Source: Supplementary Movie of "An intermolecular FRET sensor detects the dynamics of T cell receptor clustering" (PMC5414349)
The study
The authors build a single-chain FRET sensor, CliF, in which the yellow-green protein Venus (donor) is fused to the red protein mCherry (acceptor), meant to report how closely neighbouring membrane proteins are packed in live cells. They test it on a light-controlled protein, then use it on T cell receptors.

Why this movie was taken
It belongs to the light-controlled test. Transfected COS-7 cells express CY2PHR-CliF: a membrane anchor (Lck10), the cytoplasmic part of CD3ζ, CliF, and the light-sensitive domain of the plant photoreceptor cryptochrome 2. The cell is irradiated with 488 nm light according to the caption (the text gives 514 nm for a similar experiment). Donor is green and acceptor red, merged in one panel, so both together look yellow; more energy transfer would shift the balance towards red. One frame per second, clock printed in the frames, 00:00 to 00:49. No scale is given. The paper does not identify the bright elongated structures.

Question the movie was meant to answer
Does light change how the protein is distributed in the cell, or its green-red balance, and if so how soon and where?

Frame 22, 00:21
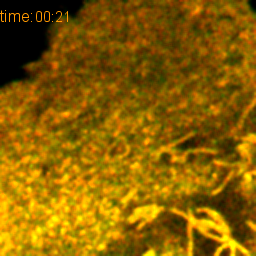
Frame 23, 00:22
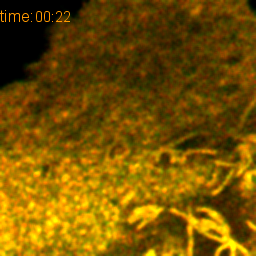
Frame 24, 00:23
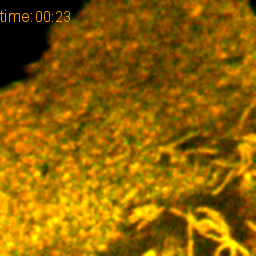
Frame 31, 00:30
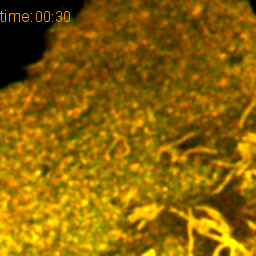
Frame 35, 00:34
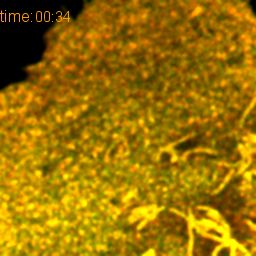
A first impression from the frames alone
The balance turns back toward Venus while the clusters stay. Frames: the balance moves toward mCherry from the first second, is furthest there at about 00:18 to 00:26, then returns partway from about 00:27. Grains stay distinct and increasingly fixed. Earlier notes put 00:24 to 00:30 at about 7% mCherry loss against 2 to 4% Venus loss, and 00:30 to 00:34 at about 6% Venus gain with steady mCherry. Inference: visible clustering and nanometre proximity come apart. Clusters may repack with fluorophores farther apart, mCherry may bleach and release Venus from quenching, or focus may drift. Permanent Venus bleaching alone predicts the opposite direction.

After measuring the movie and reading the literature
Colour balance partly reverses while clusters stay
In one filmed cell, the red-to-green balance of a light-clustered sensor protein rises for about 23 seconds and then falls roughly half way back although the clusters remain, but no control was filmed and an optical change starts at about the same time, so the movie does not show that the molecules moved apart.

The tests that would settle the cause were not filmed: raw channels, donor lifetime over the 50 s, directly excited mCherry, and a construct that cannot cluster. What follows concerns one cell in one movie.

The sensor carries a yellow-green donor and a red acceptor on one chain. As cryptochrome clusters in light, neighbouring chains should pass on more energy and the balance should move to red. It does: the red/green ratio climbs from 1.14 to 1.47 at 00:23. Then it falls to 1.29 by 00:49. It falls in 58 of 60 never-clipped blocks, by a median 40% of the earlier gain, and all 60 remain above their start. Grain contrast does not fall (0.130 at peak, 0.135 at end), and grains keep their places better. So the reader saw correctly. The reader's percentages, however, belong to the bright lower-left sheet, partly clipped in red; over the blocks both colours brighten during the return.

Why it falls is untested. The fall comes in two steps with a near-plateau between. Around the first, an optical change occurs: the small offset between red and green images shrinks, on fixed fibres too, the picture sharpens, and brightness rises unevenly. That points to a moving focal plane. But several measurements speak against focus as a full answer. An optical-looking dimming at 00:22 left the ratio unchanged; blocks that brightened most lost least ratio; differences between blocks are reproducible, not even; and the second step has no clear optical mark. The other ordinary cause is loss of mCherry. Where summed signal stayed flat, red fell slightly and green rose, and a yellow donor fused to mCherry is known to brighten when mCherry is bleached. Steady bleaching alone, though, would not pause for ten seconds. Unequal bleaching is a published warning for such recordings. Loosening inside clusters stays possible; grains lose slightly more ratio than the spaces, but spaces and fibres lose it too.

The paper's Fig. 3a shows this same cell, and the inset of Fig. 3b already plots a decline from about 0.70 to 0.65, which the text calls a plateau. Its peak is later and its fall smaller than in the movie, and its 40 s line scan lies above its 20 s one, opposite to the movie. Supplementary Figs 3 to 6 do not test it.

I conclude that the turn is real in the file and partly plotted already. An optical or dye effect is likelier than molecular loosening, but neither is shown. That visible clustering and nanometre proximity part is neither established nor excluded.

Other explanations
(1) Real loosening or reorientation inside persistent clusters, about 0.15. For: grains lose a little more ratio than spaces (about -15% versus -11%) while grain contrast holds; the optical account fails several of its own tests. Against: the fall is also between grains and on fibres (fibre pixels 1.46 to 1.29); the main step begins with an optical change. Grains were chosen on summed signal and blur mixes them with surroundings, so this test is weak.
(2) Reversible photoswitching or another dye effect, about 0.06, untested.
(3) Display scaling or clipping as a modifier, about 0.04: return survives in never-clipped pixels, but raw data are absent and the movie's time course differs from the paper's plot.
(4) Cluster disassembly, about 0.03: grain contrast and persistence do not fall.
(5) Venus bleaching alone: wrong sign (inference).

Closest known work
Nearest: the source, PMC5414349 (opened), whose Fig. 3b inset already plots a rise and mild decline of R/G in this cell. Left as new: only that grains persist and grow steadier during the decline, and the remark that the two part; its cause is untested.
PMC5607329 (opened in part): unequal bleaching gives false FRET changes in time-lapse, and FRET changes bleaching rates. Same confound; mTurquoise2 donors, no clustering.
PMC1995760 (opened in part): SYFP2 fused to mCherry brightens after acceptor bleaching (E 38%). Same kind of pair; deliberate 568 nm bleaching.
PMC5482817 (opened in part): CRY2 clusters form in seconds and reverse when light ends; passages read show no FRET fall under continuing light.
PMC7001971 (opened in part): mCherry as acceptor, bleaching controls; no matching time course.
Abstract openings only: PMC12661439, PMC5601944, PMC2571114, PMC8160235.
In seven searches I saw no paper reporting falling FRET inside persistent CRY2 clusters.

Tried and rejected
Clipping as the whole cause: return persists in never-clipped pixels. Lateral drift: too small. Signal loss alone: the 00:22 dimming leaves the ratio unchanged. A simple even ratio shift from colour-dependent focus: tested and contradicted, block differences are reproducible. Misalignment as cause of the rise in red-green correlation: alignment recovers only about 0.01. Cluster dispersal: not seen. Frames of equal brightness before and after the peak gave near-equal ratios, which did not separate explanations because ratio and brightness both change with time. Time mapping of Fig. 3a panels to movie frames: not established. My first draft's phrase that the optical account matches the blocks is withdrawn.

